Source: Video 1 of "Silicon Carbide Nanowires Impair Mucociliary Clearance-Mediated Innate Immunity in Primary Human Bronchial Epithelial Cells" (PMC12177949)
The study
The authors apply silicon carbide nanowires, silica, quartz, graphene or carbon nanotubes once a day for four days to primary human bronchial epithelial cultures (MucilAir, healthy donor, grown at an air-liquid interface, with ciliated, goblet and basal cells), and test effects on mucus, cilia and the epithelium.

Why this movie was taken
It belongs to the mucociliary clearance assay, done after the four days. By file order this is the untreated control (vehicle: 0.05% BSA in 0.9% NaCl); the frames carry no label, so the condition is not certain, and the other movies show nanowire-exposed cultures. The small round objects are polystyrene microbeads, 30 µm in diameter, placed on the apical surface as tracers. Single view through a 5× objective at room temperature; 60 images at 4 per second, about 15 s. No scale bar or clock; the bead diameter can serve as scale. The yellow tint on some beads is not explained.

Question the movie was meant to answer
Do the beads on the culture surface move, and if so how fast and in what directions?

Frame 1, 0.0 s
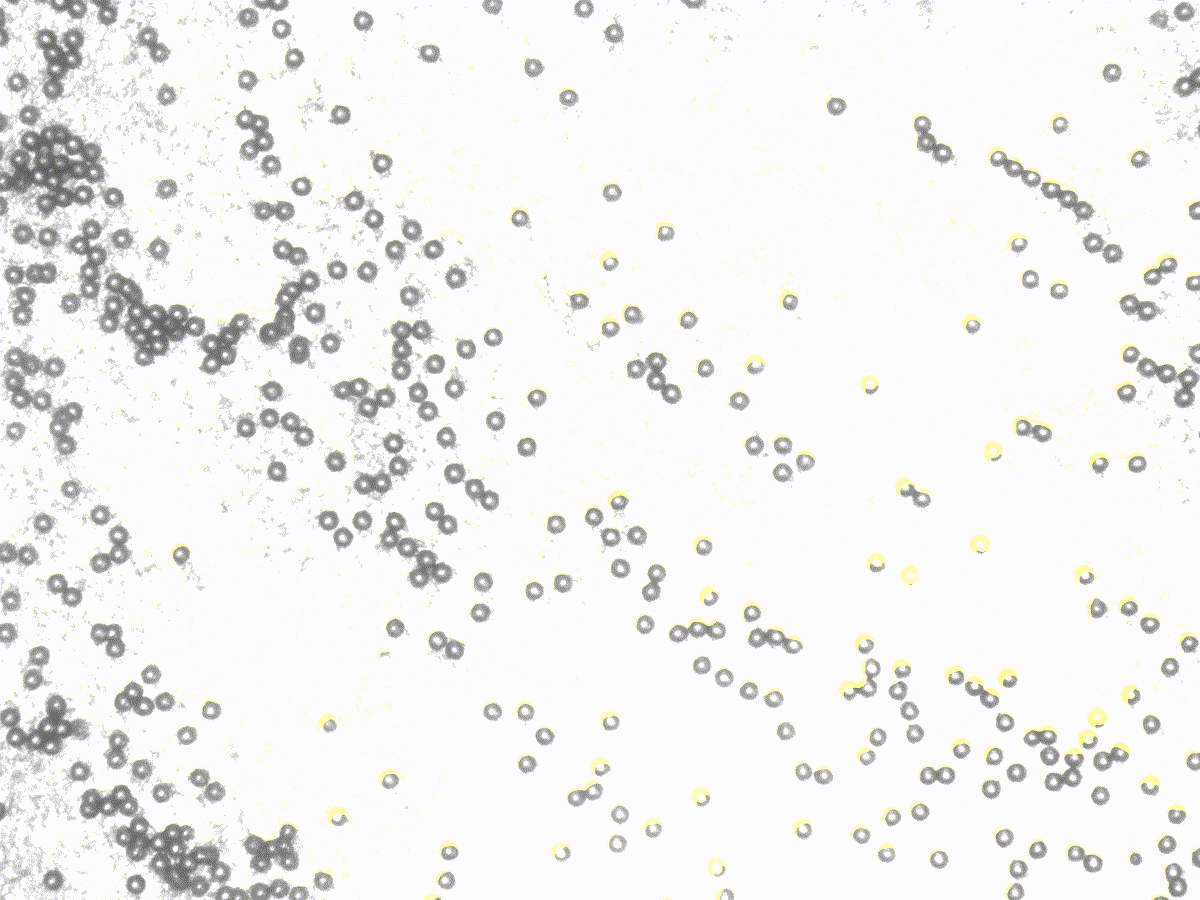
This airway epithelium clears its surface by coupling mucus to beating cilia. Goblet cells secrete mucins that hydrate into a sticky gel, ciliated cells bearing hundreds of cilia a few micrometres long beat in a thin periciliary liquid beneath it, and basal cells replenish both types. In healthy airways, dynein-driven strokes coordinated between neighbouring cells push the gel and its trapped particles in a common direction. In an insert culture there is no outlet, so the flow often closes into swirls.

The beads test the output of that whole chain. Each 30 µm bead spans several cells and is far longer than a cilium, so it should report the collective transport of the surface layer; the cells and cilia themselves are not resolved here. Scaled by the beads, the field covers about 2 mm of epithelium, enough to compare directions between regions.

At this moment the surface layer carries beads singly, in short chains and in dense clumps, including a curved band near one edge. Mucus strands or flow could have gathered them, but so could capillary attraction or uneven deposition. The grainy texture among the clumped beads may be mucus or the cell surface. One frame cannot show whether the cilia are moving this load; if this is the vehicle control, I would expect transport.

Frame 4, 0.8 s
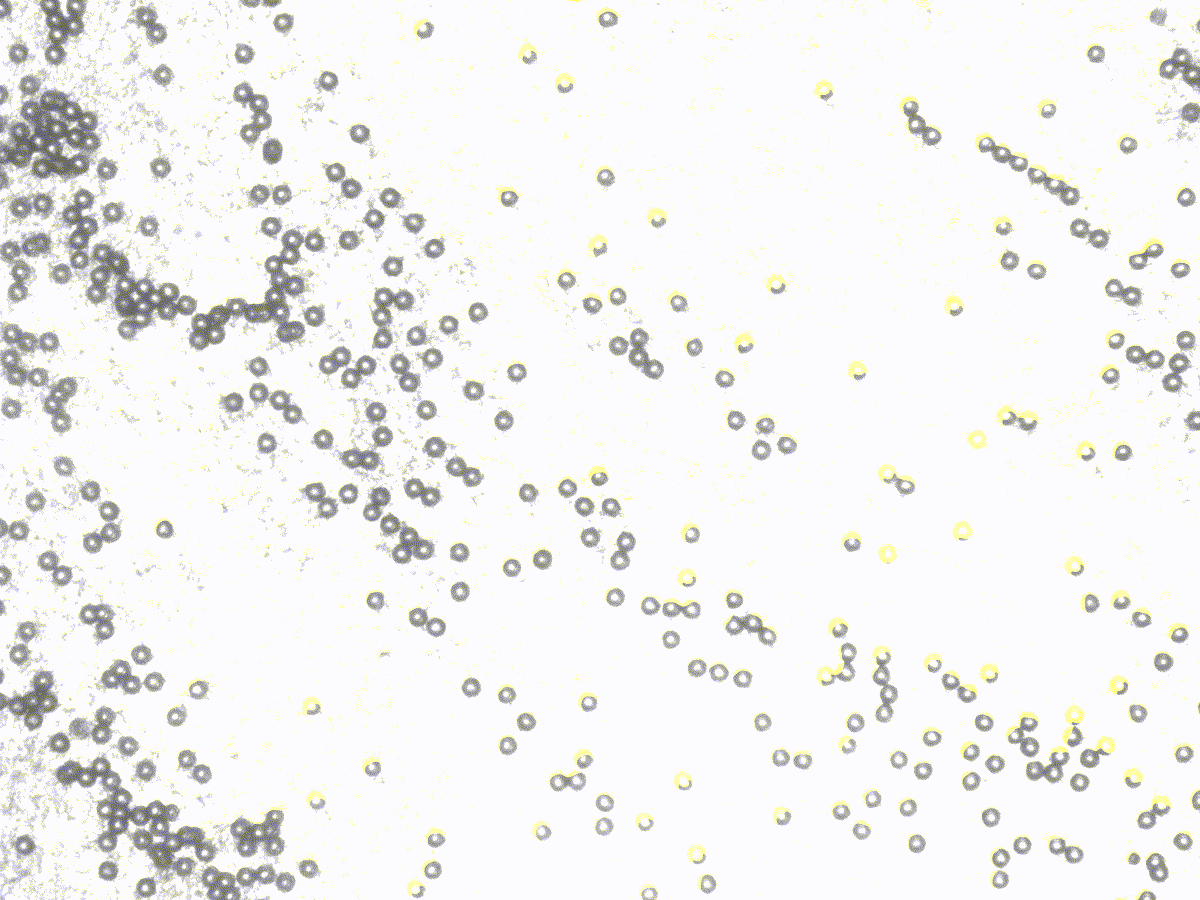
The surface layer is being transported, probably by ciliated cells beating in enough coordination to carry the whole layer. Nearly every bead shifts the same general way, toward the upper left. The first step is about a fifth longer for slow and fast beads alike, which suggests uneven frame timing rather than a slowing tissue; after it the steps are steady. Scaled by the beads, speeds are roughly 40 µm/s in the upper-right region and up to about 75 µm/s in the lower-central stream. The median near 50 is somewhat above the 20-45 µm/s reported for untreated or saline-treated nasal cultures in the same bead assay at room temperature (PMC11390883), so clearance here is brisk.

Direction changes across the epithelium: beads in the lower-central stream travel more leftward, while those at the far left go almost straight up, so the flow bends, perhaps as part of a large swirl. Those differences, and a few specks that stay put, argue against stage drift.

Long chains keep their shape, consistent with beads held in cohesive mucus, although capillary attraction could also bind them. The curved band does deform, however: its gap closes and two beads above it come to overlap, suggesting local convergence.

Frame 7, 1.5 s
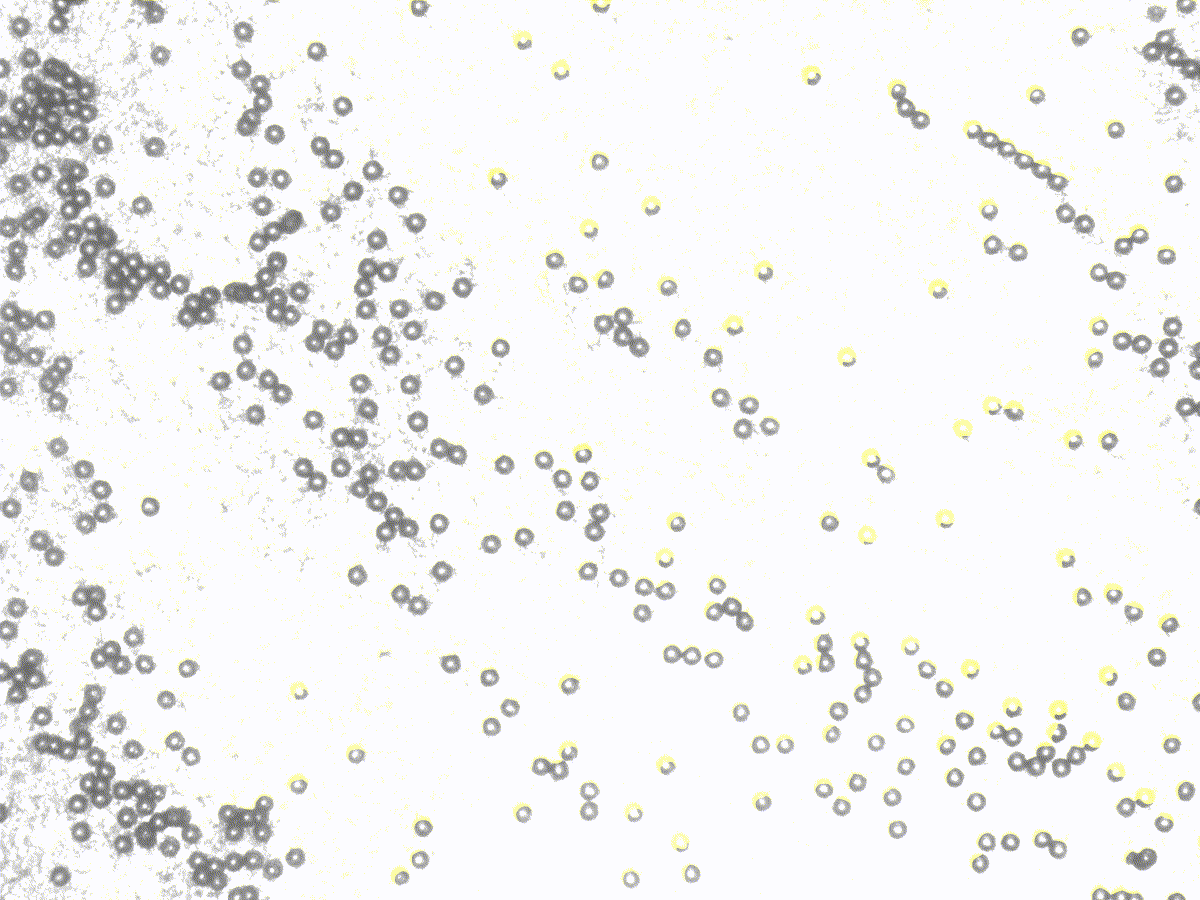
The mucus-borne load keeps moving at a near-constant pace, with no stalls between successive frames. This suits many cilia beating asynchronously enough to average into continuous drive. The long chain in the upper right still advances at about 40 µm/s without breaking, and much of the lower-central stream runs at roughly 50-70 µm/s.

Beside the curved band, though, the layer is shearing. The two overlapping beads have separated: one slid left and upward with its chain at about 80 µm/s, while the other rose at only about half that speed. This corrects my reading of their overlap as convergence; they were passing. Just below, another pair has come to overlap, and beads in the lower part of the band crowd together. The beads therefore probably sit at different depths, in mucus that yields locally rather than as one rigid sheet. Uneven ciliary drive or mucus thickness could produce this, but neither is resolved.

A few fixed specks still hold position as beads pass, so the transport is real.

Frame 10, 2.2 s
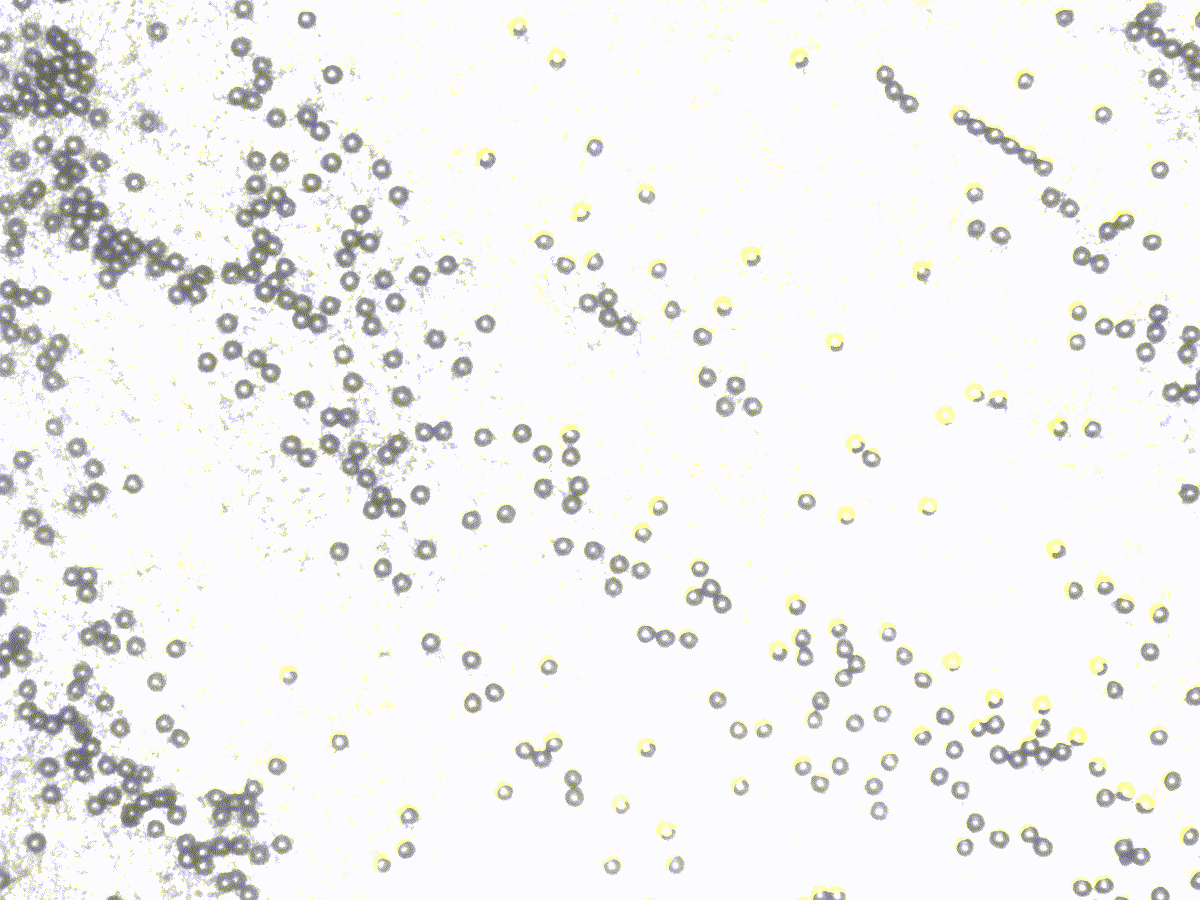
The surface layer is still being carried along steadily, and the curved band now looks like a place where faster and slower mucus meet. A small bead group behind the band, moving up and left at about 70 µm/s, has caught up with a part of the band moving almost straight up at only about 35-45 µm/s, nearly closing the space between them. So some local convergence is real, alongside the passing I described earlier.

Just above, the pair that overlapped at 1.5 s has separated: one bead went with its chain at roughly 60 µm/s while its partner lagged. Another overlapping pair slightly lower also opened up. Repeated slip along this same line suggests a standing shear zone, probably where the leftward stream turns upward, with cilia beneath differing in beat direction or drive; thicker mucus slowing some beads is an alternative.

Near the lower-right edge, one bead slows to about 10 µm/s against a small dark body, roughly 20 µm wide, while a second bead passes over the same body at about 45. So an obstacle or sticky patch can hold one piece of cargo without stopping what rides above it. The long chain holds its shape at about 40 µm/s.

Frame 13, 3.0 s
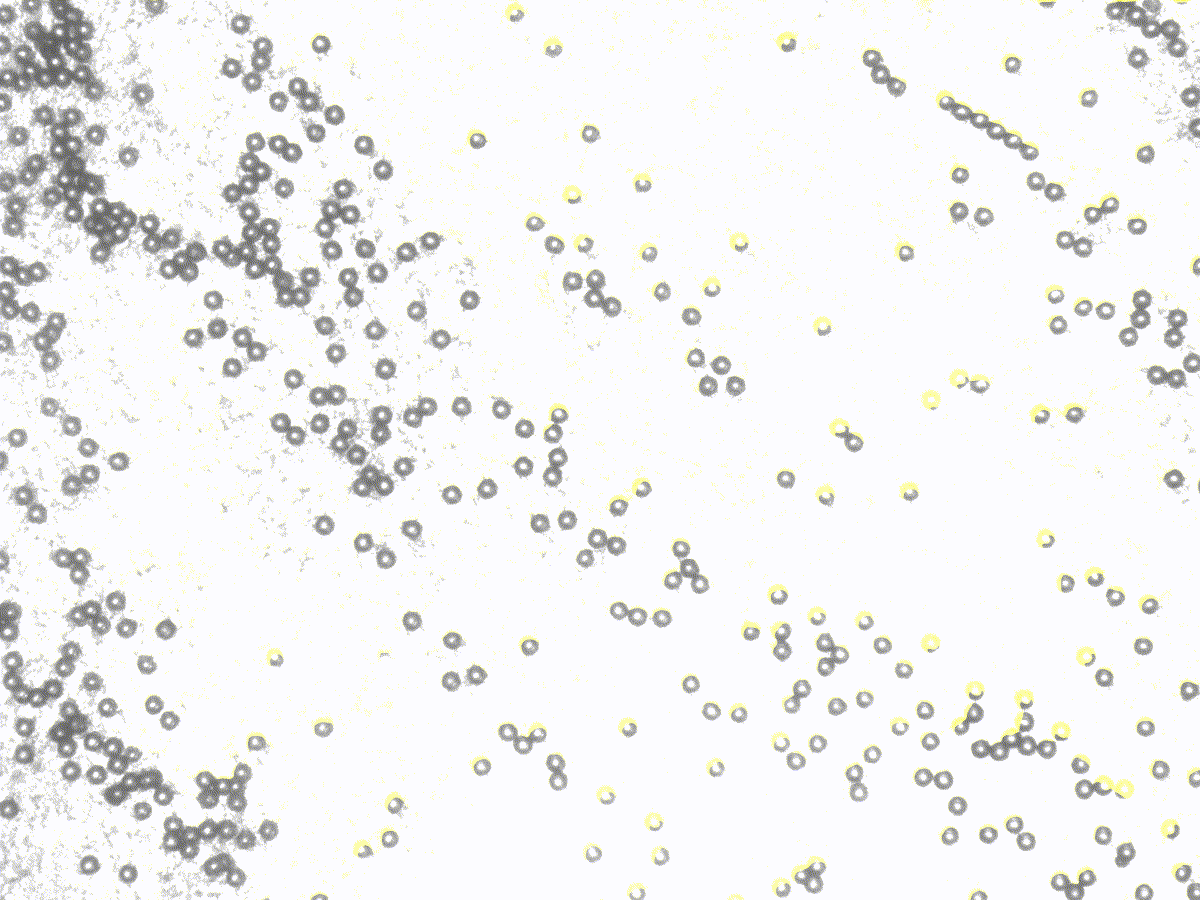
The ciliated surface is still moving its load without a pause, but the drive is unequal across the tissue. A slower patch stands out near the right margin, below the level of the long chain: about half a dozen scattered beads there creep at roughly 20-35 µm/s. The chain and nearby beads above make about 45-50 µm/s, and the lower-central stream 70-80. Fewer or less aligned ciliated cells, or thicker or tethered mucus, could slow this patch. It might also lie nearer the centre of a swirl, but no beads are seen returning the other way.

The shear zone around the curved band persists. Where the bead column meets it, a touching pair separated as one bead rose at about 60 µm/s and its partner at 40. Farther down, the leading bead of another pair slowed against a clump while the trailing one closed in. Repeated slip and crowding here support a lasting feature of the flow, with mucus yielding locally, rather than one-off collisions.

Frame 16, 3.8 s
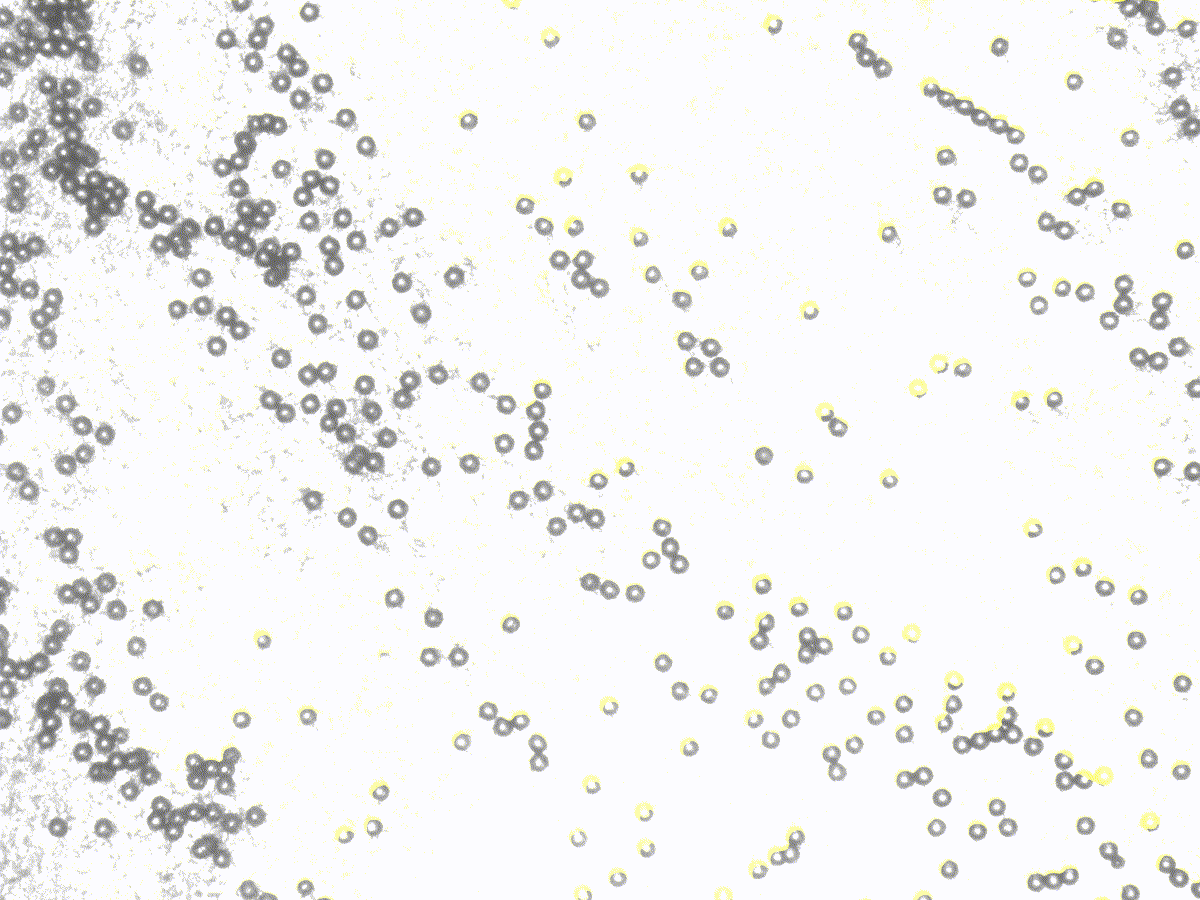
The cilia keep driving the whole surface layer at a steady pace, but that layer is not carried as one sheet. Above the curved band, a bead moving up and left at about 85 µm/s catches a neighbour rising almost straight up at half that speed, overlaps it completely, then emerges on its far side. Such a pass needs the two to lie at different depths or sit in separately sliding mucus.

The slip is not confined to that shear zone. Near the right margin, below the long chain, one bead at about 70-75 µm/s pulls ahead of neighbours at 50-65. In the upper middle, a few beads creep at about 25 µm/s among others at 45. Speed differences between neighbours this close fit layered or patchily tethered mucus better than regional ciliary drive alone.

The regional pattern still persists: the lower-central stream runs at 75-90 µm/s, the slow right patch at 20-35, and beads crowd further along the band's lower end.

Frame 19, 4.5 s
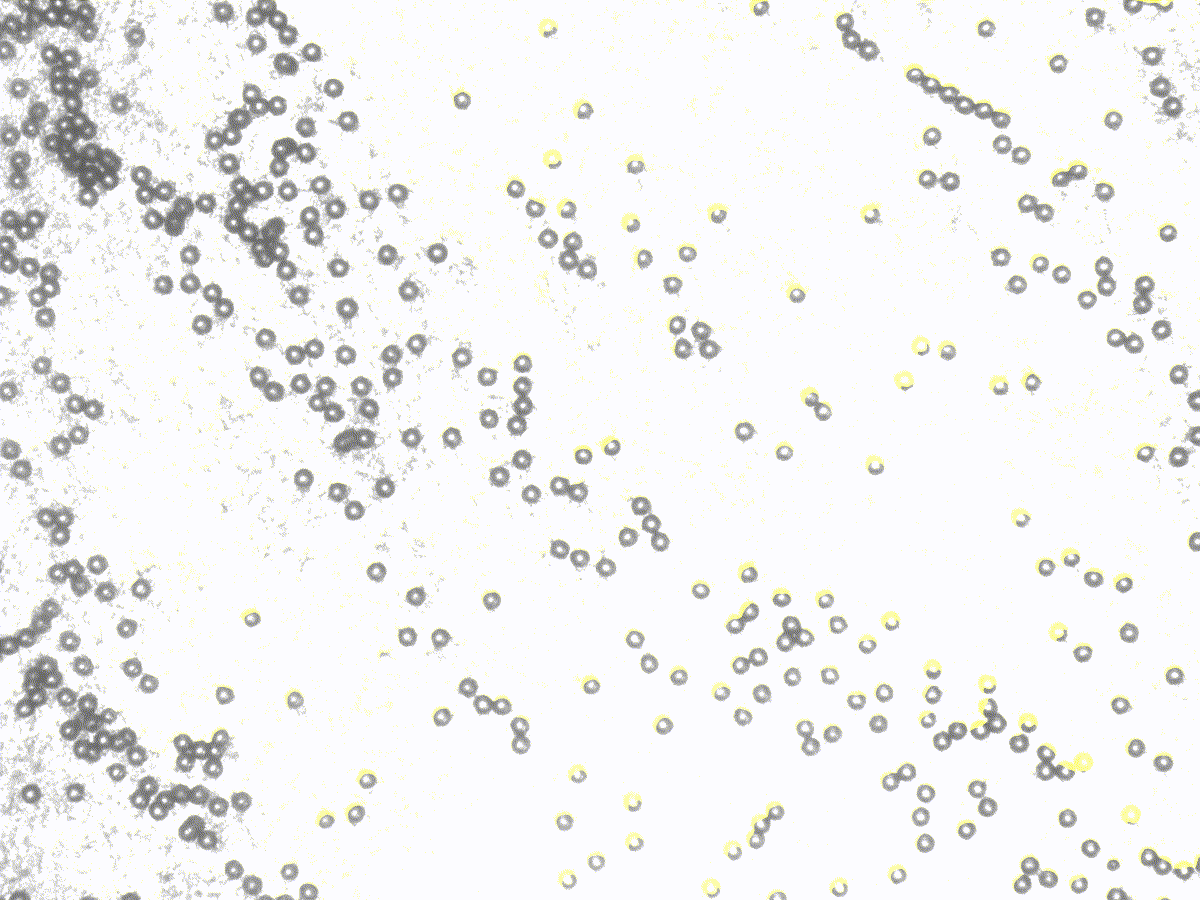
The ciliated surface keeps delivering its load without a stall, but the layer yields in another place, near the lower-right edge. A straight row of three touching beads folds there as its middle bead rises out of line. Just upstream in the stream, several beads slide almost straight left at about 30 µm/s, while a close neighbour climbs diagonally at about 80. Neighbours differing in direction as well as speed fit beads held at different depths, or mucus patches driven separately; a local change in ciliary beat direction could add to it. The long upper chain still holds its shape at about 44 µm/s, so cohesion varies across the layer.

Above the curved band, a diagonal group at about 90 µm/s catches a bead rising straight up at 40 and overlaps it, while lower down three beads compact into a tight clump. The shear zone therefore persists. Fixed specks stay put, ruling out drift.

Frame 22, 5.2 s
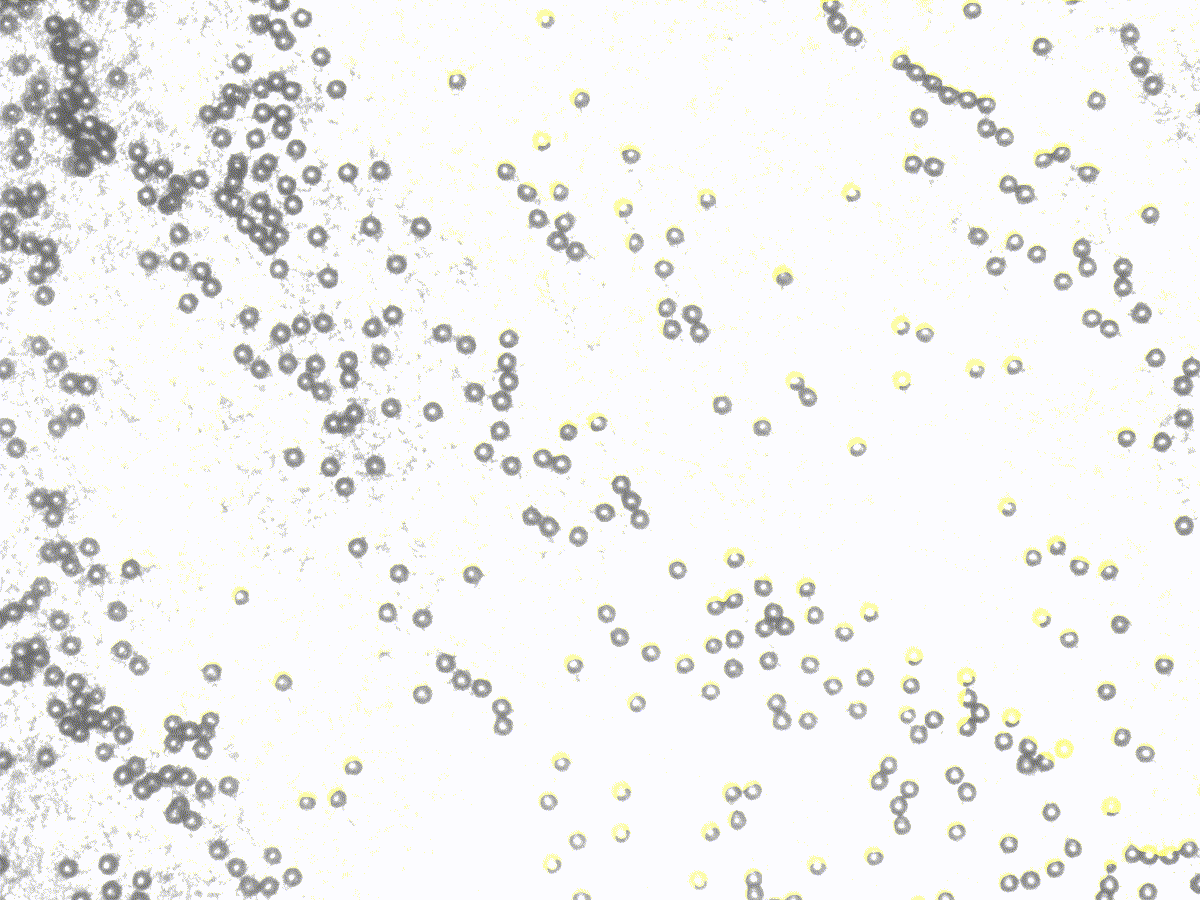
The cilia keep the load moving, but one bead is now clearly uncoupled from it. Right of centre, below the long chain, a bead shifts barely 5 µm/s, while neighbours about 60-100 µm away pass at roughly 60. An unciliated patch large enough to reach those neighbours would probably slow them too, so the bead is more likely stuck to the epithelium, caught on a feature not much wider than itself, or held by anchored mucus; in pig trachea, MUC5AC reaching out from goblet cells is thought to hold mucus bundles back (PMC5596833). A bead in another plane is also possible.

Cohesion fails in the lower-central stream as well: a short three-bead row breaks up as its middle bead moves out at about 90 µm/s, against 60-70 for the others. Along the curved band, the tight clump noted at 4.5 s fans open, so it was a passing overlap rather than lasting compaction. The long chain stays linked at about 40 µm/s but has begun to bend toward its rear, and the slower right-hand beads now make 30-45.

